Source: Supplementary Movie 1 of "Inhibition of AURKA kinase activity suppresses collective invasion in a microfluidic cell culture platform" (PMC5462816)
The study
The authors build a chip in which cultured tumour cells face a 3D gel and a serum gradient, watch the cells over time, and test what the kinase AURKA does in their behaviour.

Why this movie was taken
It is part of the basic description of the chip, filmed in a live-cell station. The cells are MDA-MB-231 human breast cancer cells; the text mentions no drug or gene change for this movie. They were seeded in a side channel in medium with 1% serum and settled on the face of 50% Matrigel, which fills the central chamber. Medium with 10% serum is in the opposite side channel. Side channels and chamber join through trapezoidal galleries; one is shown, between slanting dark walls. From the layout, the cell side is probably at the top and the high-serum side below. Transmitted light, no fluorescent marker, single panel. Frame interval, total duration and scale are not given.

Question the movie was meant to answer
How do the cells behave at the gel over time, and how are they arranged if they move?

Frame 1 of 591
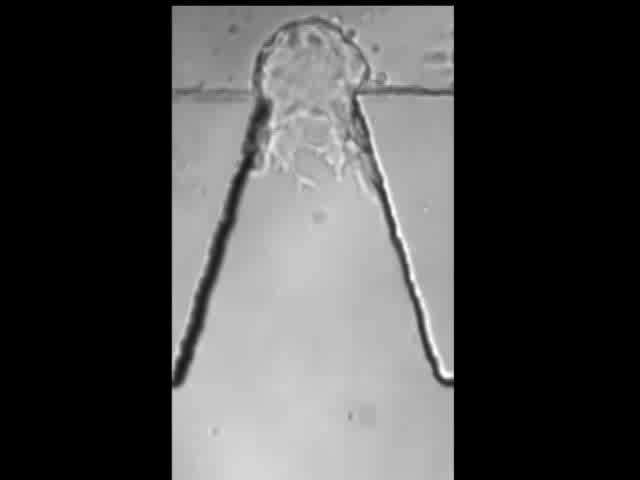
MDA-MB-231 cells are facing a choice between staying on the surface of a basement-membrane-like gel and entering it. Matrigel supplies laminin and collagen IV, which cells grip through integrins and can squeeze through or cut with proteases such as MT1-MMP. The richer serum on the far side should diffuse through the gel as a gradient of growth factors and lipids such as LPA. From other work, these triple-negative cells are mesenchymal, with little E-cadherin, and often invade as elongated single cells; the test here is whether they enter singly, in streams or as a connected group.

Invasion seems to have begun already, so this is probably not the moment of seeding. A crowded mass fills the rounded cap at the narrow mouth, which may be gel bulging into the cell channel and coated by cells. Beyond it, cells occupy the neck of the gallery, and slender, refractile cells or protrusions form an uneven front, reaching furthest along one side wall. That wall may offer stiff support or a gap beside the gel. A short, bright process at mid-front looks nearly separate, but links out of focus could be missed. The gel beyond is essentially cell-free, and one frame cannot show whether the serum gradient is guiding the cells.

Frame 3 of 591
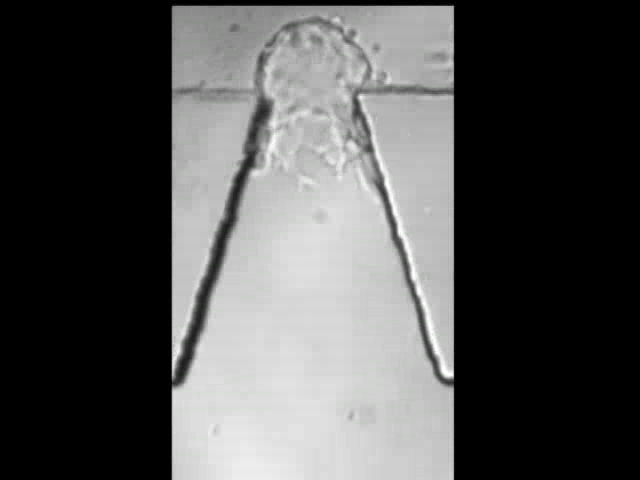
The invading MDA-MB-231 cells hold their ground over these two frame steps. The front keeps its uneven outline, still reaches furthest along the same side wall, and no cell has entered the clear gel beyond. The short process at mid-front looks a little more compact, but the whole field brightens by about a tenth over the same steps and the gel behind it is lit more strongly, so that faint tip simply loses contrast. Nothing here shows a protrusion being pushed out or pulled back.

With hundreds of frames to come, the lack of advance probably means only that the interval is short compared with the time a cell needs to open a path through Matrigel. It says nothing yet about serum guidance or whether the cells move together.

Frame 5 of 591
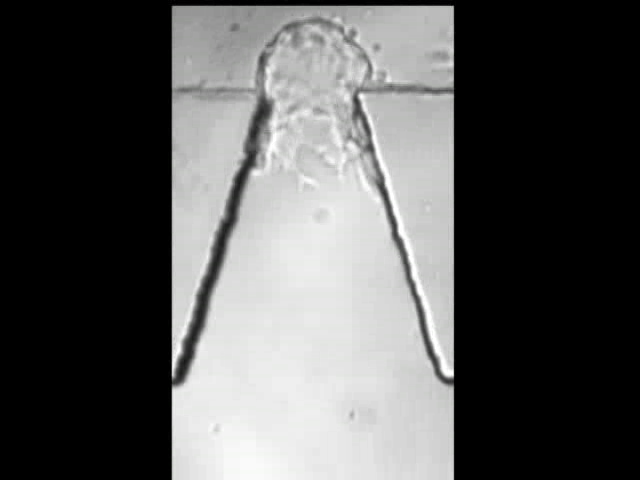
The MDA-MB-231 front still holds its position, and no cell yet shows a measurable push into the gel. The mid-front process has the same length and sideways slant as at the start, as expected if its adhesions to the laminin-rich matrix are holding and net growth is too slow to register over so few frames. Brightness is still rising across the field, so its slightly different look two frames ago is no evidence of a tip extending and withdrawing. What can be made out better is its shape: besides the sideways arm, a short second arm points straight into the gel, so the process is already forked.

A faint curved edge behind the process hints that it belongs to a cell reaching back into the group, which would make it a protrusion rather than a detached cell, though the link is not clear. The strand along the wall has not measurably advanced, and the gel ahead remains empty of cells. The sideways slant of a single process is no evidence for or against guidance by serum.

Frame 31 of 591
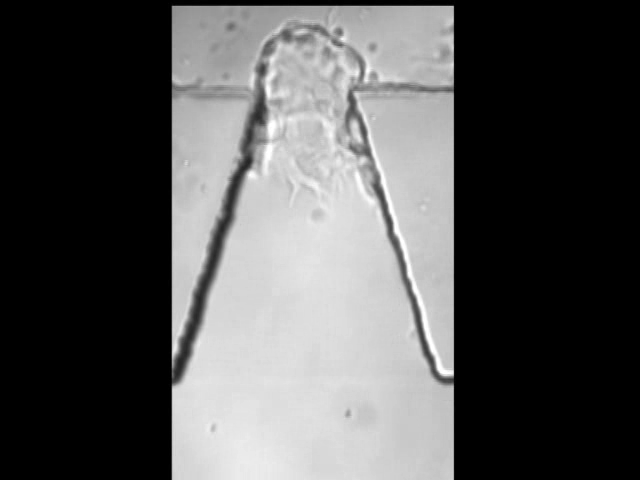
One MDA-MB-231 cell at mid-front, or perhaps two overlapping ones, is now gaining ground in the Matrigel. The forked process grows into a branched one: the arm pointing straight into the gel lengthens steadily for most of the interval and then appears to draw back by about a quarter of its length, while the sideways arm later sends out fine prongs, one turning deeper and one continuing toward the leading wall. Growth followed by a partial withdrawal fits a tip testing how well it is anchored, although a faint end slipping out of focus could look similar. Their common stem can now be followed back toward the group, which supports a protrusion from an attached cell. Actin-driven growth is probably being held by integrin adhesions, with proteases or pulling forces loosening a path, though neither is visible here.

Neighbours toward the leading wall put out fine processes of their own, while the strand along that wall hardly advances, so the wall's early lead is shrinking. Beside the same wall, a lens-shaped space opens as the cell layer in the neck parts from the wall, and the cap has begun to sink slightly. So far tips lead and bodies stay behind; growth toward the probable serum side fits guidance, but that is also the only cell-free gel.

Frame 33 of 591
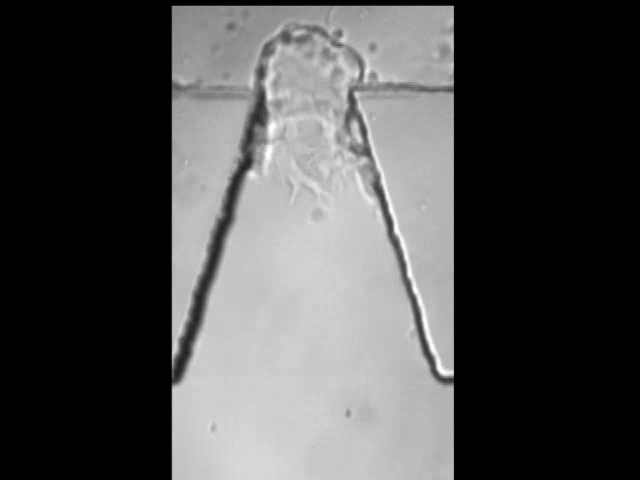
The branched MDA-MB-231 protrusion is holding the ground it gained, with its sideways arm already divided at the tip. The arm pointing straight into the gel keeps the same length, and the two prongs of the other arm, one toward the leading wall and one deeper into the Matrigel, were already present when this short interval began. The field darkens markedly over these frames, which makes the fork and the spur beside the stem stand out better; no new branch needs to have formed.

Holding several branches open at once would fit a cell sampling more than one path, with adhesion deciding which branch survives. That is a guess, since neither the adhesions nor the actin is visible. The different directions of the prongs also show no single preferred heading yet. The strand along the wall has not advanced, and no cell body has followed the tips into the gel.

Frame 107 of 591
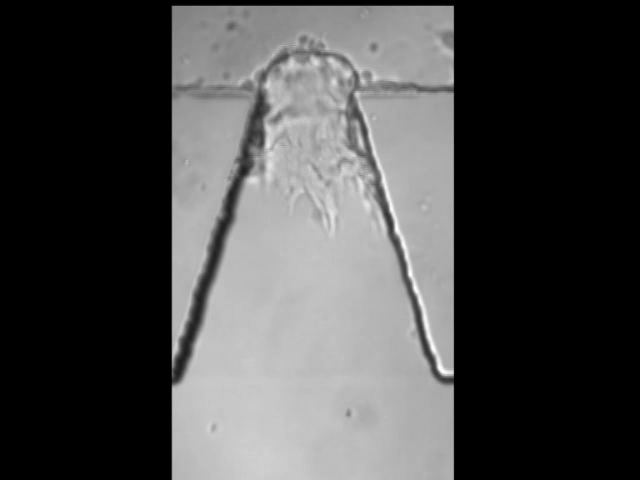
The MDA-MB-231 cells now advance as several neighbouring strands. The branched process has chosen a main path: its sideways arm thickens, turns deeper into the Matrigel and becomes the leading tip, while the straight arm bows and gains little. Midway through, a neighbouring process slants in from the leading-wall side to meet the turning arm in a V, and the two then lead as a bundle. The later cell may be using a path already opened by proteolysis or pulling, though overlap at different depths could look similar. The wall strand, stalled before, now extends too, with fine parallel processes beside it.

At the rear, the rounded cap steadily sinks toward the gallery mouth, losing roughly a third of its height, while the arc across the neck stays nearly fixed, so the whole mass is not simply sliding inward. Cells may be leaving the cap for the neck, or actomyosin may be contracting it and any gel inside. A few small round cells sat on the cap's outside from the start; more collect on its top and at its foot late on, and whether they are arriving or being left behind is unclear. No separate cell is visible ahead of the front, which favours connected strands so far.

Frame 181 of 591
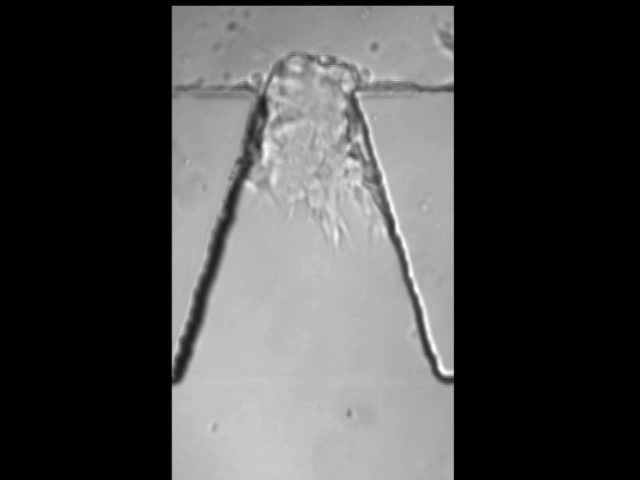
The MDA-MB-231 group is now filling in behind its leaders, widening the invasion more than deepening it. The lead bundle gains less than half the depth it gained over the previous stretch and its end frays into several fine, parallel tips, while refractile, rounded outlines, probably cell bodies, crowd up to its base and close the V-shaped gap. Bodies that earlier lagged behind the tips are thus catching up, perhaps along matrix already loosened by proteases or pulling. Late on, thin processes also appear toward the opposite wall, so most of the front now takes part, still with no clearly detached cell ahead.

At the rear, the cap keeps sinking at about half its earlier pace, its flank on the side away from the leading wall draws inward and its outline turns lumpy. Round cells on its top and at its foot away from the leading wall flatten into that outline, which favours joining over being left behind, but one at the foot nearer the leading wall stays round. The neck arc becomes fainter and broken late on as cell texture spreads across it, suggesting cells are moving or rearranging there; contraction could also reshape the cap.

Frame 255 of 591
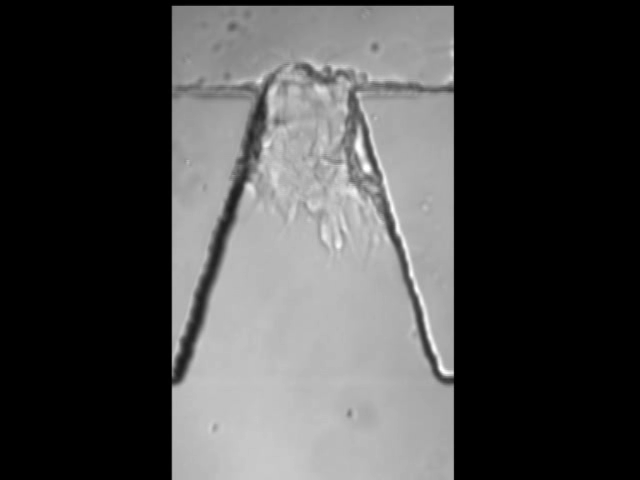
The MDA-MB-231 group is under growing mechanical strain at the rear while its front gains ground only slowly. The lens-shaped space beside the leading wall opens steadily into a long clear gap, as the adjoining cell layer peels from the wall but stays attached above and below it. Over the same period the cap sinks further and dents on that side, and lines resembling folds appear across the neck, including a sharp crosswise one late on. Actomyosin contraction of cells gripping each other and the gel could explain all three, though cell departure or gel loosened by proteases would also let the mass shrink.

At the front, the lead bundle swells into blunt, refractile lobes, probably cell bodies moving up behind the fine tips, which extend a little deeper. Slender processes nearer the leading wall also lengthen, and no cell clearly breaks free. The neck arc, which I described as breaking up, becomes distinct again midway before fading, so its earlier loss may partly have been focus.

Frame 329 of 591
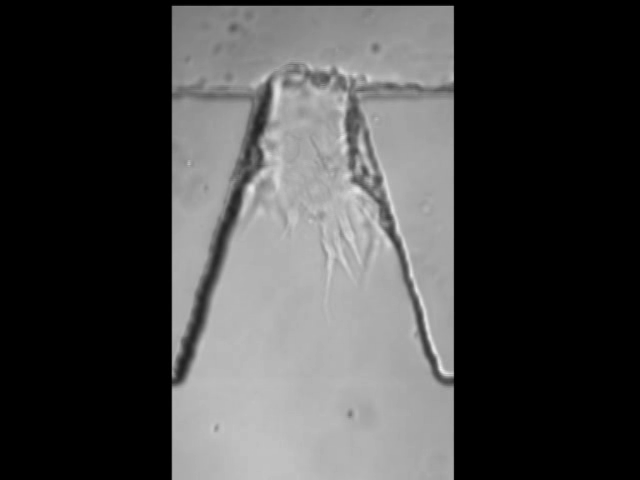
The MDA-MB-231 leaders have shifted from bulky, lobed advance to long, slender extension, and the front deepens faster than before. The lobes of the lead bundle sharpen into spindles, and from about midway one hair-thin process runs well ahead, almost straight toward the probable serum side. Its neighbours lengthen as separate, nearly parallel strands, and finer processes slant along the opposite wall. Swellings, probably cell bodies, stay far behind the tips, so actin-driven protrusion seems to be outpacing the contraction and path-widening that bring bodies and nuclei forward. All visible strands still trace back to the group, favouring multicellular streams over detached cells, though cell boundaries cannot be resolved.

Behind them, the neck's interior loses much of its cell texture while cells look denser along its sides; some may have moved forward or outward, though a late focus change contributes. The gap beside the leading wall narrows and is crossed by cells, so the peeling I described as strain is at least partly being reversed or filled.

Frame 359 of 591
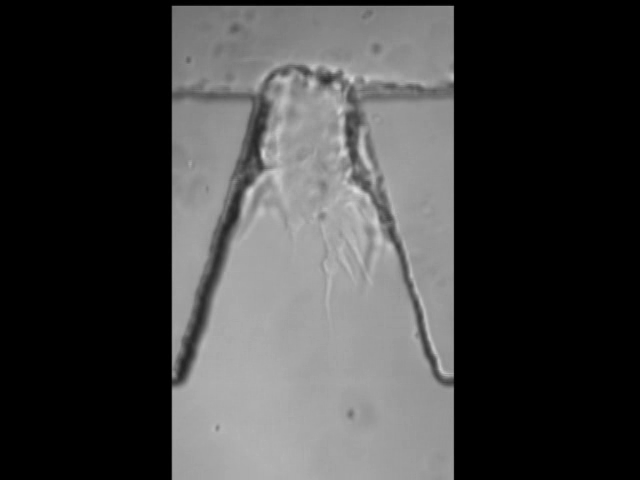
The MDA-MB-231 front is consolidating its long processes rather than repeating the earlier surge. The leading process gains only a little depth, while the small swelling along it shifts slightly deeper and the stem behind thins and kinks. That swelling could be a cell body or cytoplasm drawn toward the tip, a sign that contraction is starting to follow protrusion, though focus blurs its outline. One neighbour toward the leading wall lengthens more clearly, so tips that lagged are catching up, and every traceable strand still joins the group.

In the neck, the oblique fold-like line fades steadily as rounded outlines, probably cells, become distinct along the opposite wall. The cap's shoulder on that side also swells outward, reversing its earlier inward draw. Tension may be easing there, or cells are repopulating the edge; focus may add to the clarity. Beside the leading wall, cells fill the lower part of the gap but leave a clear slit above, so its closure is only partial.

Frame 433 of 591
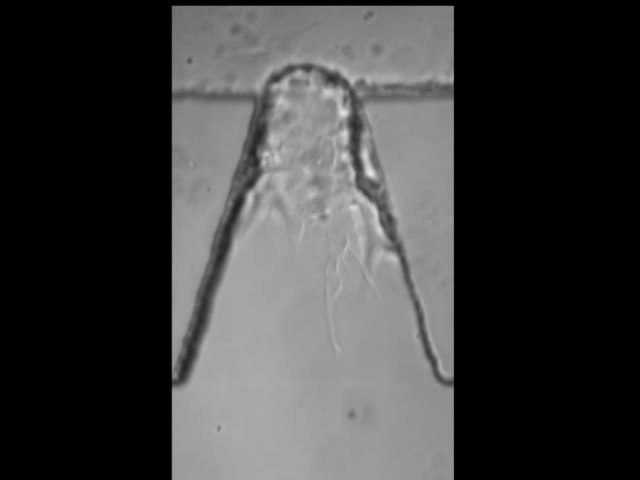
The MDA-MB-231 front is reorganising its strands while its deepest tip gains only modest ground. The leading process extends early, then slows as its end bends slightly toward the leading wall and its shaft becomes smoother. A neighbour reaches in beside the leader's swelling, and a wavy process later runs deeper alongside it. The swelling I read as a body being drawn forward may therefore have been partly a contact or crossing between two processes. Sharing a loosened or tensed matrix track would explain the convergence, though depth overlap could mimic it. Nearer the leading wall, a process arches across to meet the wall, probably finding firm anchorage. No clearly detached cell appears.

At the rear, the cap's dented shoulder fills out into a smooth dome, and the slit beside the wall shortens from above. Cells spreading over the surface, or relaxing contraction, could do both. Fine lines and rounded outlines return within the neck, suggesting that cells still occupy it, although focus may contribute.

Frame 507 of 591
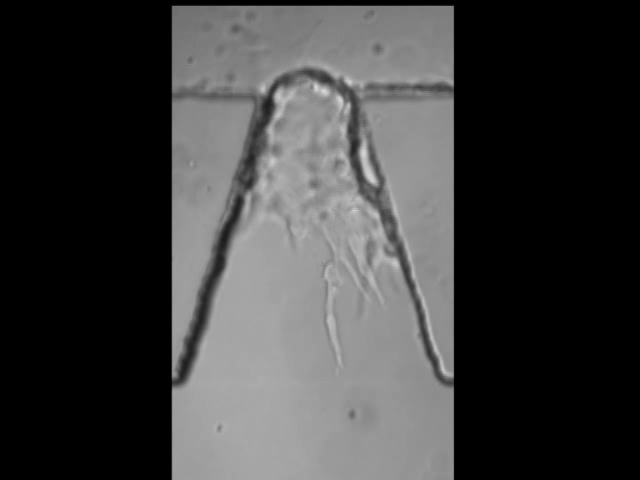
The leading MDA-MB-231 cell seems to be bringing its body forward along the path its tip opened, as that tip arrives at the wide end of the gallery. Its hair-thin process extends only modestly, by about a twentieth of the gallery's length, but thickens into a spindle, mostly in the second half of the interval, while a rounded knob forms at its rear. The wavy process beside it first crowds into loops there, then is no longer distinct, so it may have retracted or merged into that knob. Actomyosin contraction probably pulls cytoplasm, and perhaps the nucleus, into the protrusion. A slender follower reaches the knob from the group, so the leader may now be a separate cell in head-to-tail contact rather than a protrusion of the mass; a chain fits, but the junction is unresolved. Neighbours sharpen into parallel spindles slanting along the leading wall.

At the rear, the cap sinks slightly again and its shoulder away from that wall draws inward, so its recent refilling has not lasted. The crosswise line in the neck fades, perhaps partly through focus, and the wall slit stays open, so its shortening was not steady closure.

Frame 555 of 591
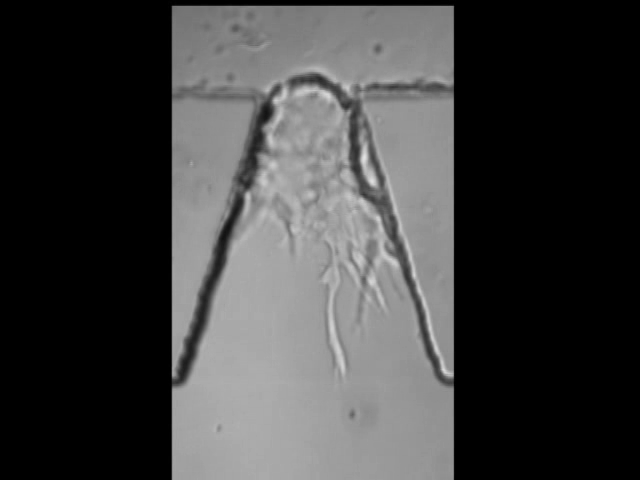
The leading MDA-MB-231 strand is moving its bulk into the tip while its tie to the group becomes stronger. The knob at the leader's rear shrinks to a small angular spur by midway, as the shaft ahead thickens and the tip, only slightly deeper, turns blunt and frayed. Contraction at the rear probably squeezes cytoplasm forward while actin keeps probing at several points. The follower now runs almost without a break into the leader, so my suggestion of a separate leading cell is less secure; a tightly joined chain or one long cell would both fit. Beside it, a process crosses the parallel spindles at another angle, probably at a different depth, and lengthens, as does one beside the leading wall.

At the rear, the cap sinks further and both shoulders draw in, leaving a sharp notch beside the leading wall. The crosswise neck line returns faintly, which fits renewed contraction, though cells leaving the cap could contribute. Rounded outlines emerge beside the wall slit, suggesting cells still populate the neck, partly revealed by focus.

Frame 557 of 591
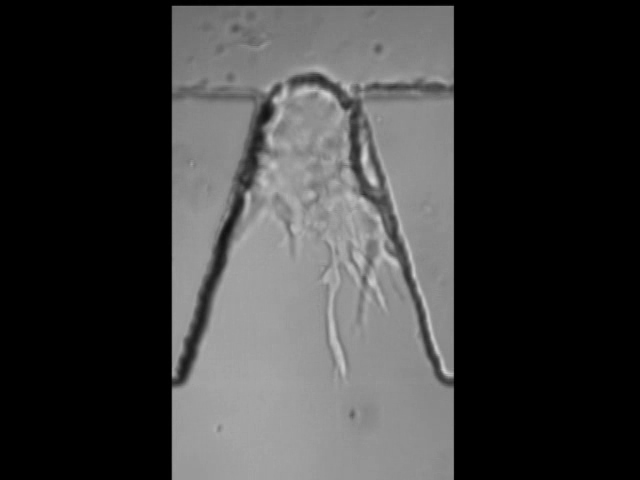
The MDA-MB-231 group essentially holds its arrangement over these two frame steps. The leading strand keeps its depth, its blunt, frayed tip and the angular spur at its rear, and the follower still runs into it almost without a break. The crossing processes beside it also keep their angles and lengths. Adhesions are probably holding these protrusions against contraction while net movement stays too slow to register over so short an interval.

At the rear, the cap and its notch are unchanged, so the sinking seen earlier is slow, not a sudden collapse. The clear slit beside the leading wall keeps its width; it looks duller only as the whole field dims slightly. The pause neither separates a tightly joined chain from one long cell nor adds evidence on serum guidance. No cell has detached into the gel ahead.

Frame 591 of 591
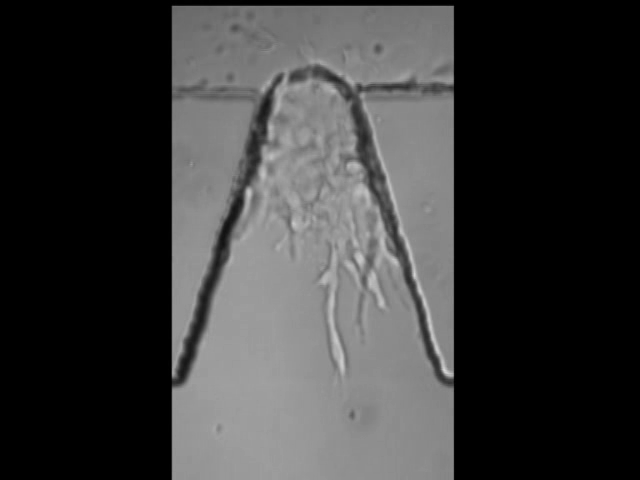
The MDA-MB-231 mass at the rear is now recoiling outward, undoing much of its latest contraction while the front keeps its anchorage. The layer beside the leading wall moves back toward it, and the clear slit narrows and then closes. The cap rises over the same frames, losing its notch, becoming a smooth dome and regaining most of the height it had just lost; both movements are about half done together, so they are probably one mechanical event. Lower actomyosin tension would let stretched cells and gel spring back; gel swelling, a pressure change between channels or cells spreading could also contribute. Fine threads become visible on the channel side of the cap late on, and rounded outlines sharpen in the neck, both possibly partly through focus.

The leading strand does not retreat, so the whole mass is not sliding backward. Its shaft thickens slightly near the tip while the body of the tip gains nothing; only fine filaments reach a little further, just past the wide end of the gallery. A neighbouring crossing process lengthens modestly. The movie thus ends with connected, multicellular-looking strands and no clearly detached cell. Their growth toward the probable serum side remains compatible with guidance, but without a no-gradient comparison it cannot show it.

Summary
MDA-MB-231 cells invade the Matrigel-filled gallery by sending out long protrusions, probably actin-driven and held by integrin adhesions, while cell bulk follows more slowly. No frame interval is given, so times are frame numbers. At frame 1 the cells already fill the cap and gallery neck. Nothing measurable moves at the front through frame 5; then a branched process gains ground by frame 31. Neighbours join it by frame 107, and the front mainly broadens to frame 181. Blunt lobes, probably cell bodies, swell the lead bundle by frame 255, with faint tips about 60% of the way along the gallery. These sharpen into slender processes by frame 329, reaching about 80%, the fastest deepening seen. The leader then slows, arrives at the gallery's wide end at about frame 507, and from 433 to 555 thickens as material probably moves toward its tip. At the rear, the cap loses about two thirds of its height by frame 255, partly refills at its shoulders, sinks again to 555, and regains most of that second loss by 591. The layer peeled from the leading wall returns to it over the same last frames. Actomyosin contraction could drive these rear changes, but cell departure or gel deformation could contribute.

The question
The movie answers this largely for behaviour and partly for arrangement. It clearly shows cells extending from a crowded mass, slowly and unevenly, until one strand spans the whole gallery (frames 1, 33, 255, 507 and 591). Their arrangement is mostly multicellular-looking strands, several nearly parallel, with spindle-like leaders and denser cells behind. No clearly detached cell appears. At frame 507 the leader may be a separate cell touching a follower, but by 555 and 591 the strand looks almost continuous, and boundaries are unresolved here. A fluorescently stained gallery in the same paper's other movies (its treatment is not stated there) shows what look like nuclei within the strands and leading spindles, which favours chains of cells. In another chip, MDA-MB-231 invaded a fibrous mesh as single cells; their lack of E-cadherin fits either single cells or loosely joined streams [PMC6875428]. Growth toward the probable serum side fits guidance, but without a no-gradient control the movie cannot demonstrate it.

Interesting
First, the rear contracts and recovers while the front keeps its ground. Cap sinking by frame 255, and the cap rise and wall-gap closure that run together between 555 and 591, suggest changing tension. The movements are clear; the cause is uncertain. Gel-embedded beads, pressure monitoring and blebbistatin could separate contraction from gel swelling or flow.

Second, the leader extends first (255 to 329), then thickens (433 to 555). Moving the nucleus and cell bulk through the gel may limit invasion. I am fairly sure of the sequence, less of the cause. Live nuclear and membrane labels, with myosin or protease inhibition, would show what moves and what holds it back.

Third, invasion is lopsided: strands go deeper in the centre and toward the leading wall than along the opposite wall. Shared loosened tracks, wall support or uneven gel could explain this. In the stained gallery, cells lie mainly in two layers at different depths and along the side walls, so some strands here may follow a surface rather than cross the gel's interior; this movie has no depth information to tell. Replicate galleries, live imaging through the depth, cleaved-matrix staining and reversed or absent gradients would test these explanations.

